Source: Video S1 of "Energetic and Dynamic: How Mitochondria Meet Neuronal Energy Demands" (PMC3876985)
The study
This is a short review, not a full experimental paper. The authors discuss how mitochondria supply energy in long, compartmentalised nerve cells, and the image-based methods used to quantify mitochondrial behaviour in neurons.

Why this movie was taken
It illustrates one of those methods, time-lapse fluorescence microscopy of labelled mitochondria, from which individual mitochondria can be tracked by hand or with software. It shows a cortical neuron expressing a mitochondrially targeted fluorescent protein, so the green signal marks mitochondria; the rest of the cell is not labelled. The particular protein is not named. No drug, stimulation or mutation is mentioned. There is a single panel, 512 by 512 pixels, with no printed clock, scale bar or labels. The species, frame interval, total duration and scale are not stated. The file has 719 frames but only about 360 distinct ones, so many frames are repeats.

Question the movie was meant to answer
How do individual mitochondria in a neuron behave over time, in position, direction and speed if they move, and do they differ from one another?

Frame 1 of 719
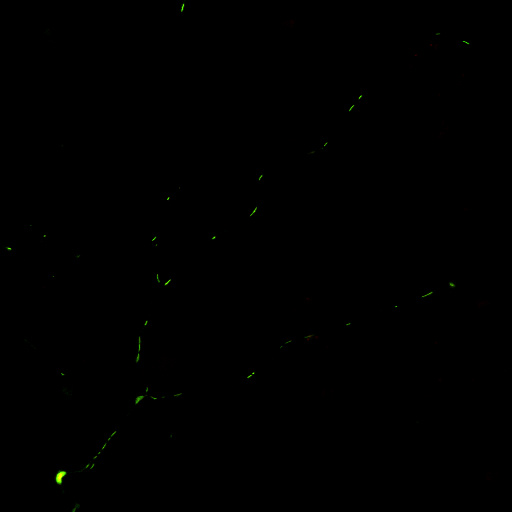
A cortical neuron distributes separate mitochondria along very long, thin processes, so that ATP supply and calcium buffering lie close to where they are needed. In neurons generally, kinesin-1 carries mitochondria toward axonal microtubule plus ends and dynein carries them back, both coupled through Miro and TRAK adaptors. Raised calcium and anchors such as syntaphilin hold many organelles still. In axons, typically only a minority move at any moment. The movie will test how individual mitochondria differ in position, direction and speed.

Here the targeted fluorescent protein shows short rods and dots strung end to end, tracing otherwise unlabelled neurites. The brightest, curved mass is only about twice as long as a typical rod, far too small for a cell body, and faint signal continues beyond it to the edge of the field. It is probably a swelling packed with mitochondria, or degenerating material. The neurites branch away from this end, so the cell body probably lies out of view beyond it. I call that direction inward, although polarity is unproven. From the mass a closely spaced row leads to a wedge-shaped cluster, where the process appears to branch. Beyond this, mitochondria are sparser, with long empty stretches, so the supply is patchy rather than a continuous network. Which neurites are axons, and whether every mitochondrion belongs to this cell, is unclear. One frame cannot separate moving mitochondria from docked ones.

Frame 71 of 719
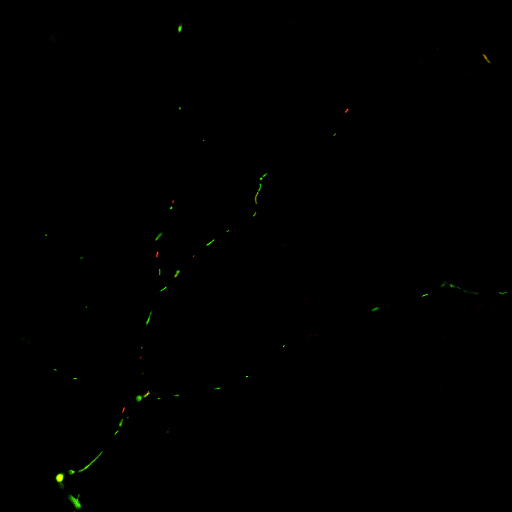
The neuron is redistributing its mitochondria along the neurites, and a new label makes some individually traceable. Between the first two images, rods in the stretch above the first branch, and several far along the upper neurite, gain a second, longer-wavelength signal while neighbours do not. The fluorescent protein was probably photoconverted locally by light, since a physiological change would be unlikely to pick out such discrete patches. The companion movie of this article uses such a protein.

From the stretch above the branch, tagged mitochondria spread both ways: two climb to the upper fork, one runs inward past the branch, others stop near the branch and one lingers. This fits a mix of kinesin-driven, dynein-driven and docked organelles.

At the upper fork, a tagged and an untagged mitochondrion meet, keep distinct ends for two images, then form one evenly dual-signal rod. Three images later it becomes two pieces with the same mix: a small one that stays and a longer one that leaves outward. Fusion with matrix mixing, followed by fission, is the likeliest cause. Beside the cluster at the branch another tagged organelle takes on both signals, but overlap is possible there. The bright mass has rounded up, so it can change shape.

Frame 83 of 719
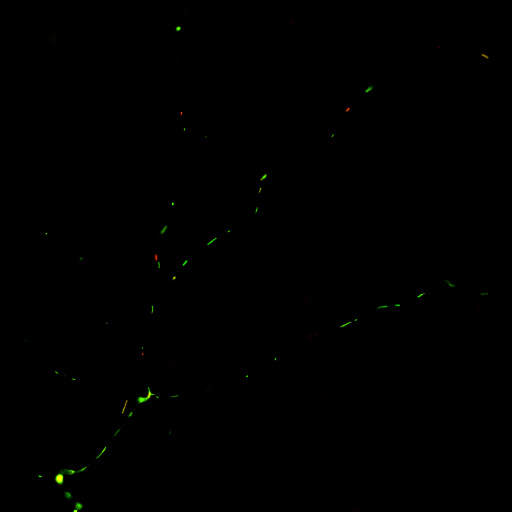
Another mitochondrion has probably fused with a neighbour. On the inward side of the first branch, in a thin process that skirts the cluster rather than entering it, a tagged organelle meets an untagged one. The two lie end to end with distinct signals, then become one longer rod with both signals spread along it, which stays uniform to the end of this interval. Such mixing is expected when mitofusins join the outer membranes and OPA1 the inner ones, letting matrix proteins diffuse between partners.

Contact need not lead to fusion. Far along the upper neurite, one untagged mitochondrion apparently travels inward and another outward past a tagged one that barely moves. Their signals coincide briefly, yet the tagged organelle then reappears alone, without lasting mixing.

Motility differs just as sharply. On the left upper branch, one tagged mitochondrion stays nearly still, probably docked, while another travels outward, pausing before a faster run, probably driven by kinesin if this neurite is an axon.

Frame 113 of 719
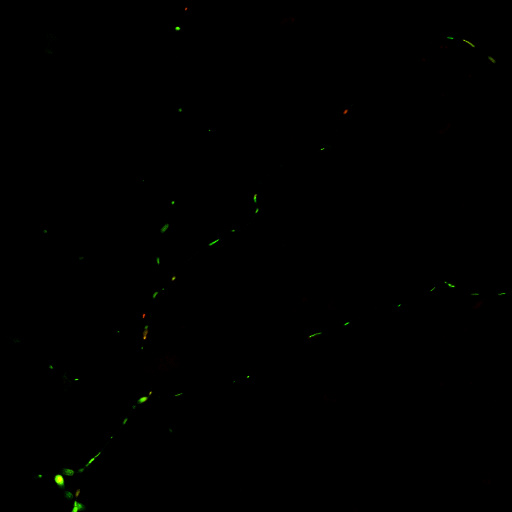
The neuron is probably following fusion with fission, so shared matrix contents are dispersed in both directions. Within one image step, the long dual-signal rod in the thin side process is replaced by two rods, each about half its length and with the same mix of signals. One bypasses the cluster and climbs the upper neurite. The other runs inward at roughly two to three typical mitochondrial lengths per image, skirts the bright mass along a separate thin process and halts near the edge of the field. They are probably daughters of one Drp1-mediated division recruited to opposite motors.

The outbound daughter reaches the small, stationary tagged mitochondrion, overlaps it for several images, then shifts a little farther as a larger organelle with even signal. No tagged dot remains there, so the two probably fused.

The still organelle on the left upper branch now moves inward in two steps separated by pauses, stopping above the first branch, so its docking was temporary. Its outward-moving neighbour passes a stationary untagged mitochondrion without visible mixing, then halts farther out. The tagged one on the long upper neurite barely moves, showing that motility varies between organelles and over time.

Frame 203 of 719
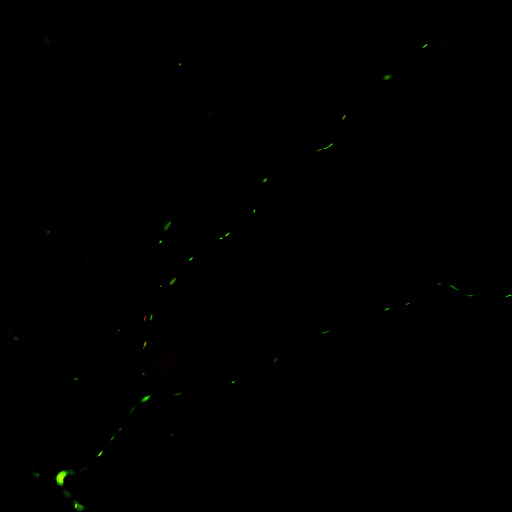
The neuron is keeping some mitochondria docked while others travel past. Two tagged organelles above the first branch hold position throughout, while untagged ones come alongside and go without visible exchange. Anchoring need not block traffic, although two thin processes run close together here, so some passers may be in the neighbouring one and unable to fuse. On the left upper branch, a small mitochondrion moves inward past a larger stationary one, then stops.

At the upper fork, the small dual-signal mitochondrion becomes a larger rod with weaker tagged signal, probably because fusion with an untagged partner dilutes the marker. Far along the upper neurite, an untagged mitochondrion arriving from outside meets the long-stationary tagged organelle late on. Signal is graded at first, then even along a longer rod. By the end two smaller dual-signal pieces are present, one at the old site and one farther inward touching an untagged rod, so fusion followed by fission is likely.

The tagged organelle beside the cluster moves a short way outward and stops, leaving no obvious tagged signal behind. It was therefore probably overlapping the cluster, not fused with it. The bright mass becomes curved again, so its earlier rounding was reversible.

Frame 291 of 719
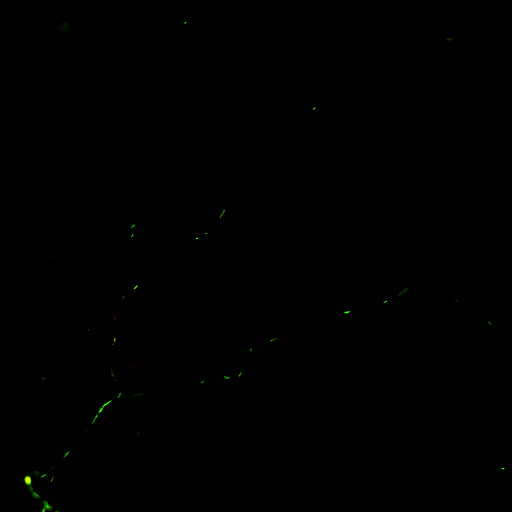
The neuron keeps anchored mitochondria in place while dual-signal ones run past them. The two tagged organelles above the first branch and the dual-signal one far along the upper neurite remain near their sites throughout; the late sideways shift of the whole field is not transport.

The inner dual-signal piece on the upper neurite apparently travels inward in large steps, probably with dynein if this is an axon, and pauses beside the rod at the upper fork. Meanwhile the small tagged dot near the branch apparently leaves outward, overlaps the lower docked organelle, reappears beyond it, passes the upper one and meets the waiting organelle near the fork. Afterwards one dual-signal organelle leaves outward along the upper neurite, and another moves inward past both docked organelles to stop near the branch as a longer, fainter rod. Both carry both signals, so exchange between them cannot be told from simple passage.

The right branch now carries more mitochondria near the first branch. The cluster there repeatedly extends into this branch, then gives way to a chain of rods on its inward side. It is therefore probably a transient gathering point whose members are exchanged, rather than one fixed organelle.

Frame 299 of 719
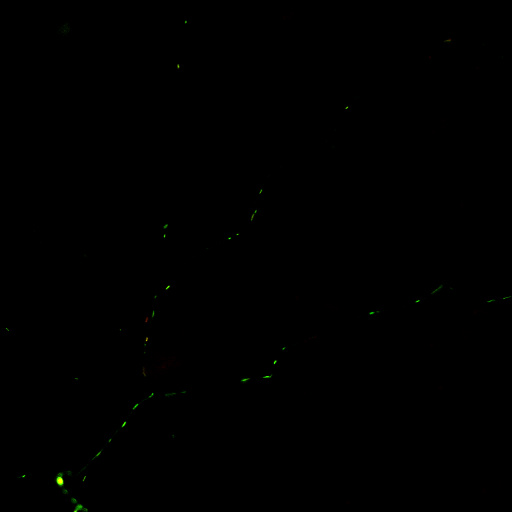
The neuron is dispersing mitochondria from the chain below the first branch, while others return from the periphery. Near-continuous at first, the chain opens into separate rods. Measured against docked neighbours, and so not the whole-field shift, two untagged mitochondria on the right branch keep nearly equal steps outward, reaching the bend, where others already linger. Such steady travel fits sustained motor transport, probably kinesin if this is an axon. An untagged mitochondrion also appears beside the faint dual-signal organelle above the branch, then beside the upper docked one; this is probably one outward passage without lasting mixing.

On the left upper branch, a dual-signal mitochondrion emerges beside a stationary untagged one and moves inward, possibly the tagged organelle that earlier halted farther out. Another mitochondrion approaches the upper fork from outside. The rod there now resolves into a fainter dual-signal part and a small untagged tip. Fission would normally share mixed matrix between both daughters, so the tip is more likely a neighbour that came alongside.

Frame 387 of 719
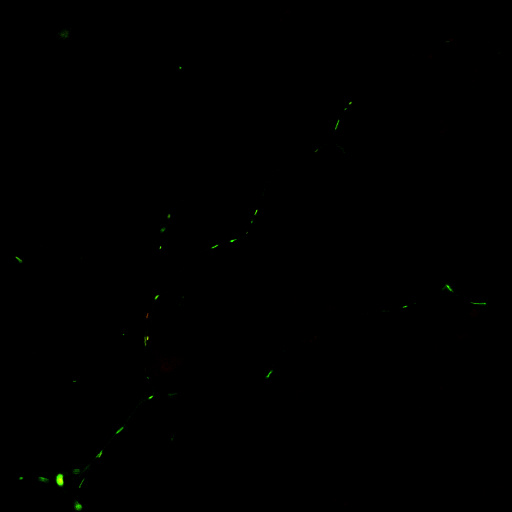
The neuron lets one mitochondrion park beside another without merging them. The faint dual-signal organelle near the first branch first moves outward a little, then reaches the lower docked one and stays alongside it to the end. The two remain distinct, so prolonged closeness has not produced visible mixing; they may share an anchoring site. The upper tagged organelle also stays nearly in place.

Docking is only relative. The rod at the upper fork creeps inward in small steps and meets a small untagged mitochondrion, and the pair then appears as one compact organelle. Overlap or fusion could explain this. Another mitochondrion leaves the fork outward at a faster pace, probably motor-driven.

At the first branch, organelles gather into one long rod while the stretch below empties, then a shorter rod remains and another lies nearer the cell body. Fission or separation of touching partners would fit, and both support the gathering-point idea. On the right branch, the group at the bend quickly thins to a single visible organelle, and is later partly replenished.

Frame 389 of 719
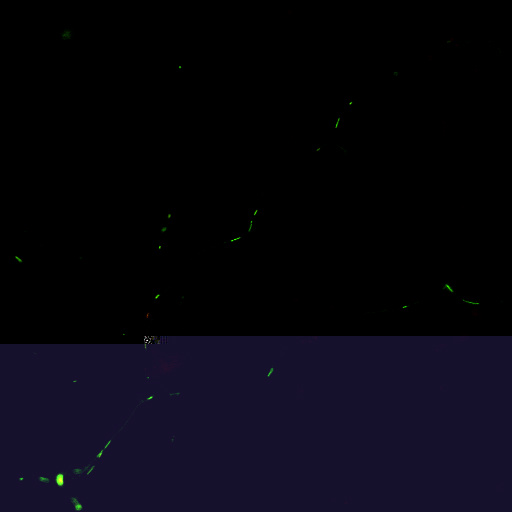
The neuron runs traffic in both directions past parked mitochondria, even over this very short step. On the inward side of the first branch, one untagged rod appears farther inward, and another from beside the bright mass appears farther out. Both now lie close to a rod that barely moved, as expected of dynein- and kinesin-driven organelles. The outward one, however, follows the thin process that skirts the bright mass, so the two may occupy neighbouring processes; identities are inferred from a single large jump.

Along the inner part of the upper neurite, one rod site empties, a rod remains near the next site, and an elongated rod appears just outward. Two rods advancing outward by similar steps would explain this. At the far end of the right-hand process, a long rod slides inward and bends, probably following the neurite's curve. The upper docked tagged organelle holds position.

The abrupt background change below is file damage, not a cellular response, and it hides the side-by-side pair, so their docking cannot be judged here.

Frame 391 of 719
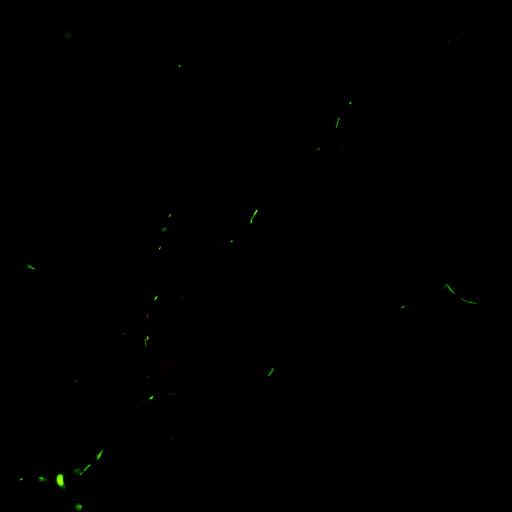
The neuron keeps its parked mitochondria in place while motors reposition others. With the image intact again, the pair at the lower docking site above the first branch still lies side by side with distinct signals, so no mixing is evident. The upper tagged organelle also stays put.

The clearest move is that of an untagged rod isolated beyond the left upper branch. It advances by about its own length or more along its axis, as expected for transport on microtubules in an unlabelled process, whose direction relative to the cell body is unknown.

On the inner upper neurite, one of the three rods gives way to a small dot, while the outer two are replaced by one longer rod. Outward movement into end-to-end contact would explain this; fusion is possible but unproven without a tag difference.

Below the first branch, the innermost rod, which had just stepped outward, now lies slightly farther inward, so its direction is not steady. The outermost rod disappears from its site and the parked one looks thicker, so it may have continued inward to lie alongside, or run outward to the cluster.

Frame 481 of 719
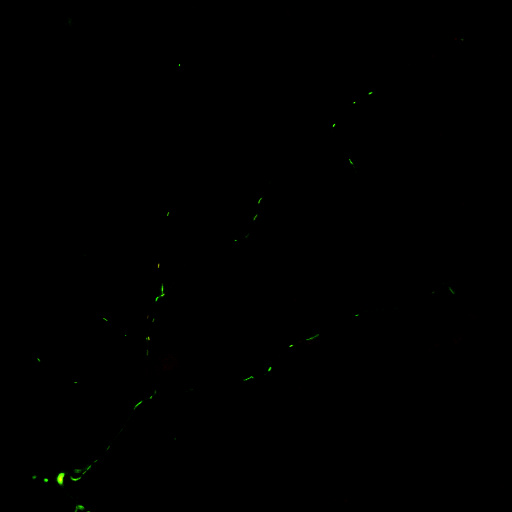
The neuron lets a docked mitochondrion exchange its contents. The upper tagged organelle above the first branch keeps its separate signal until an untagged mitochondrion from the fork comes to rest end to end with it. For several images the two ends stay distinct; then the signal is even along the whole rod and stays so, as expected for fusion with matrix mixing. About a dozen images later it resolves into two pieces with the same mix. One remains, small and faint, while the other moves outward past the upper fork onto the left branch. This fits fission, with one daughter carried away by a motor, probably kinesin if this is an axon.

At the lower docking site, the elongated partner gives way to a small piece beside its neighbour and another nearer the branch, from fission or replacement.

On the right, mitochondria spread between the bend and the far right-hand rods, linking them along one neurite. The far rods thin out while rods appear closer to the bend, suggesting inward transport; a dim rod near the first branch initially moves outward, so traffic is bidirectional.

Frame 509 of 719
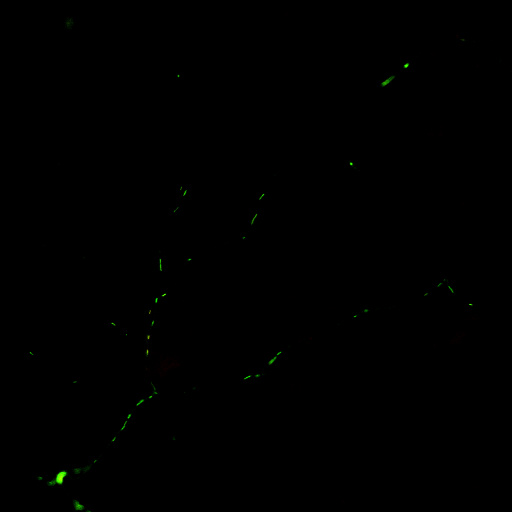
The neuron is resupplying the stretch below the first branch and sending mitochondria farther out. Soon after the start, rods fill the formerly sparse process while the site beside the bright mass empties, probably because motors carry a group outward.

Motility changes within single organelles. The dual-signal mitochondrion on the left upper branch first moves outward, then reverses, passes the upper fork and reaches the piece left docked at its old site. They form one longer shape for an image, then lie apart again. Such reversal suggests a switch from one motor to the other. The docked piece then creeps inward and vanishes from its site just as the lowest site, on the inward side of the lower docked organelle, gains tagged signal, so it probably moved or fused there. The lower docked organelle itself holds its place. An untagged rod peels away from the fork onto the left branch and soon stalls; later a small one leaves outward along the upper neurite.

At the right-hand bend, two organelles briefly join in a bright curve, then one smaller piece continues inward. At the far upper end, scattered mitochondria converge and shift outward; their broader outlines could reflect focus, so swelling cannot be inferred.

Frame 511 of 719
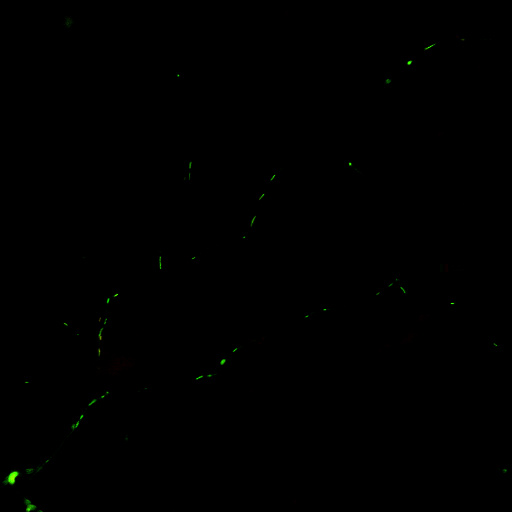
The neuron sends some mitochondria farther out in this short step while most hold position. The lower part of the image has slipped sideways as a block, so the apparent break near the upper fork is not biological.

A faint rod leaves the first branch, and an untagged one appears end to end with the lower docked organelle. It probably travelled there past the site below without stopping. Contact has produced no visible mixing. The dual-signal organelle that reversed earlier continues a short way inward and comes alongside another untagged mitochondrion.

Below the first branch, the innermost free rod moves outward to lie beside a parked one. The thin process that skirts the cluster meets the main row here, so the two may lie in neighbouring processes, and contact alone does not show a preferred stop.

At the far upper end, a broad rod gives way to a round organelle while a slender rod appears farther out. Probably the two had overlapped before one was carried off, so the earlier broad outline need not mean swelling. Fission is possible too.

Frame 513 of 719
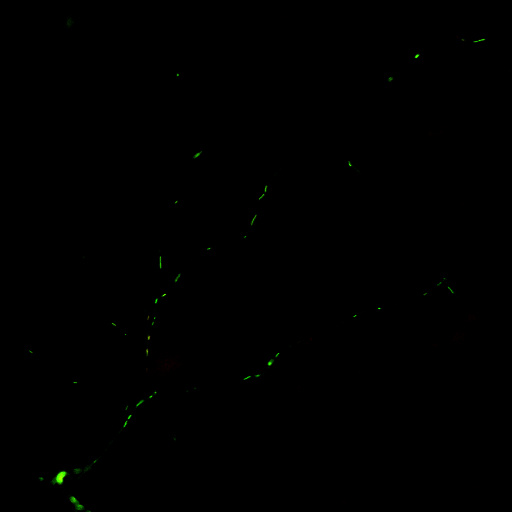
The neuron keeps most mitochondria parked while a minority travel, and several apparent pairings come apart. The lower image has slid back into register, so its block shift is not transport.

The untagged rod leaves the lower docked organelle, whose tagged signal persists, and a rod appears beyond the upper fork. If these are the same rod, it passed through without lasting fusion. The reversed dual-signal organelle still lies beside its untagged neighbour, with signals distinct.

Below the first branch, the rod that had reached a parked one has advanced outward past both parked rods, off to their side in the thin process that skirts the cluster. That contact was therefore probably between neighbours in separate processes, which would prevent fusion.

At the far upper end, the slender rod runs much farther outward than the round organelle behind it, so speeds differ within one neurite. Closer in, one rod moves inward toward a stationary neighbour. In the isolated process beyond the left upper branch, two rods separate, probably driven by opposing motors.

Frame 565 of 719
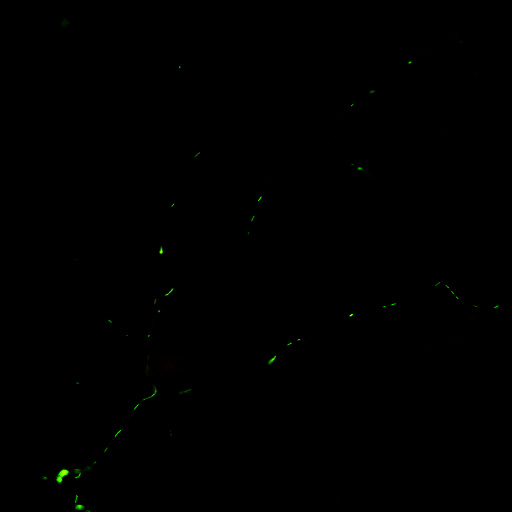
The neuron gives up a long-docked mitochondrion by mixing it with a passer. An untagged rod joins the lower docked organelle above the first branch; within two images its tagged share falls from about 0.40 to 0.28, evenly along the joined shape, as expected for fusion with dilution. The mixed rod then moves outward to the upper fork, while only a small untagged dot remains at the old site. The site below fades in both signals, so focus or bleaching may contribute. The reversed dual-signal organelle creeps outward again, so its direction is not fixed.

On the left upper branch, a long rod resolves into a dot and a shorter rod that stay end to end. Late on, a piece with weak tagged signal appears beside them, possibly the mixed rod, and all become one brighter, compact organelle. Overlap or fusion would fit.

On the right branch, the inner part of the bend group empties. A dim rod moves closer to the first branch and parks, probably by inward transport; near the end a rod from the branch comes alongside it. Farther out, mitochondria occupy a stretch beyond the previous outermost rods, consistent with outward delivery. A rod at the first branch now bends into the upper neurite, following the process around the junction.

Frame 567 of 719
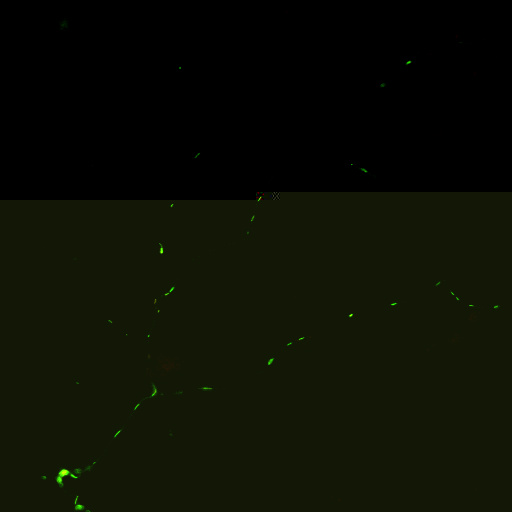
The neuron keeps most mitochondria parked while a few make large moves. On the right branch, the rod that had come from the first branch alongside the dim parked organelle now lies well outward, by more than its own length, leaving the dim one in place. The two had overlapped without lasting union, and a motor has probably carried the runner on.

On the left upper branch, the compact organelle extends a thin, curved tail outward from its bright end. A motor may be pulling out a tubule, or a partner may be sliding free; the latter would favour overlap over fusion. Near the upper fork, a long rod resolves into two pieces end to end, by fission or separation.

Below the first branch, a small rod leaves its site, with no clear destination. At the far upper end, a broad organelle moves outward toward a stationary one.

The background change is file damage again, so faint tagged signal at the docked sites cannot be judged.

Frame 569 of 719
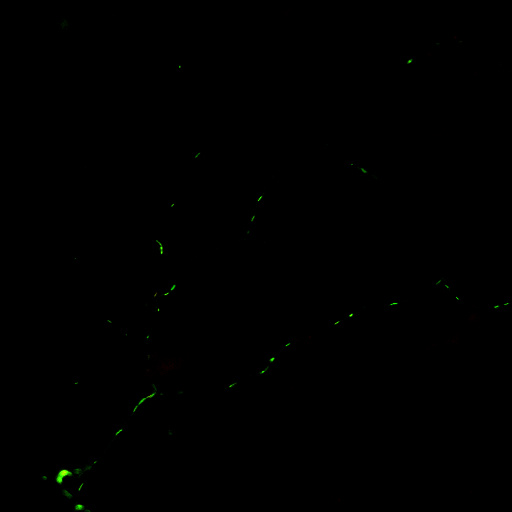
The neuron's motors are carrying several mitochondria far along the right branch while others there stay parked. The slender rod from the first branch runs on outward, leaving the faint piece behind. Farther out, a rod leaves one site and another appears beside a stationary organelle; near the far end, one parked rod's inner neighbour is replaced by an outer one. Both fit outward runs of similar length, the second passing a parked rod, though identities are inferred. One small rod instead steps inward, and a broad organelle resolves into two, probably overlapping partners separating.

On the left upper branch, the tail lengthens as the bright end resolves into two beads. An overlapping rod may be sliding out, but one mitochondrion being stretched is also possible.

At the first branch, the bent rod largely leaves the upper neurite and a chain forms on the inward side, suggesting inward sliding. The reversed dual-signal organelle edges outward again. At the far upper end, the broad mover vanishes inward of its stationary neighbour; it may have joined it, passed it or left focus. With the background restored, the lower docked site holds only a small untagged dot, and weak tagged signal remains just below it.

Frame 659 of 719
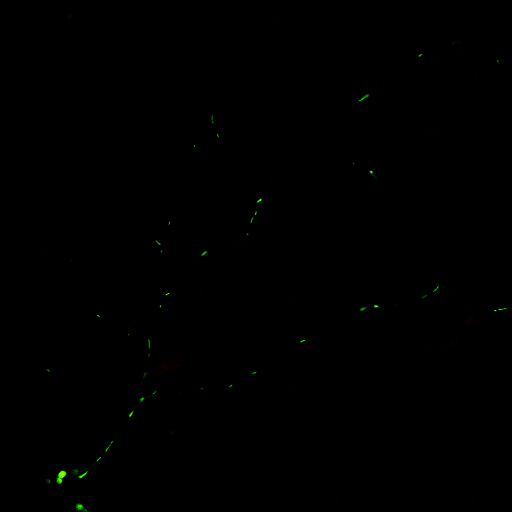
The neuron gives up a long-held docking site while resident and passing mitochondria trade places. The small untagged dot left at the lower docked site above the first branch moves inward early and reaches the site below, where weak tagged signal lingers; an untagged rod later parks just outward of it. Docking can thus last most of the movie without being permanent.

On the left upper branch, the tail disappears early, leaving a compact organelle, as a rod appears farther out; this favours a sliding partner over stretching. The reversed dual-signal organelle then runs outward beside an untagged rod, overlaps the compact one, and reappears beyond it. It passes a second small mitochondrion in the same way and continues outward with its tag, so these were passages without lasting mixing. The untagged rod stays behind and meets the compact organelle, and a dot and an outer rod replace the pair.

At the upper fork, the larger rod moves outward along the upper neurite, stalls, then runs again, while its smaller neighbour stays put. On the right branch, the inner stretch empties, then partly refills, probably from the first branch, while one organelle farther out stays parked. The bright mass now shows two clear lobes.

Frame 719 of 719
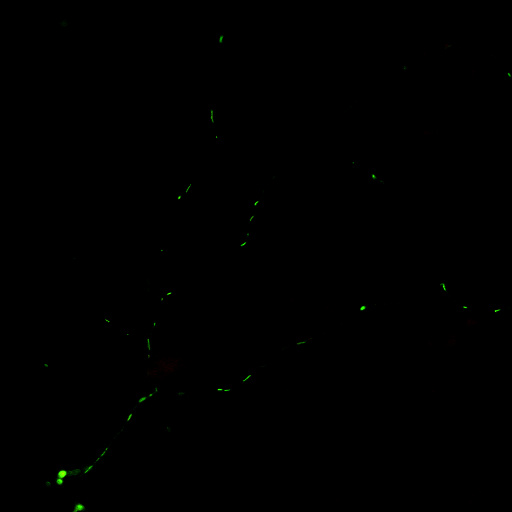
The neuron ends the movie with patchily spaced mitochondria whose occupants keep changing. On the right branch, a rod leaves its parked partner and apparently runs a long way inward, slowing to a stop short of the first branch, probably a dynein-driven run if this is an axon. Its partner stays until late, then shifts inward into the vacated position. Nearer the branch, two organelles also shift a short way inward and hold, and the runner halts just outward of them, so rather similar spacing hides turnover.

On the left upper branch, a rod leaves a small docked dot, meets an outer mitochondrion and apparently separates again; a compact organelle then parks farther out. Another rod visits the dot and disappears. Along the upper neurite, the outward runner reaches the parked row, while a smaller organelle later leaves inward. Without distinct tagged signal, fusion in these meetings cannot be judged.

Overall, mitochondria differ in speed, direction and pausing, and some change behaviour over time.

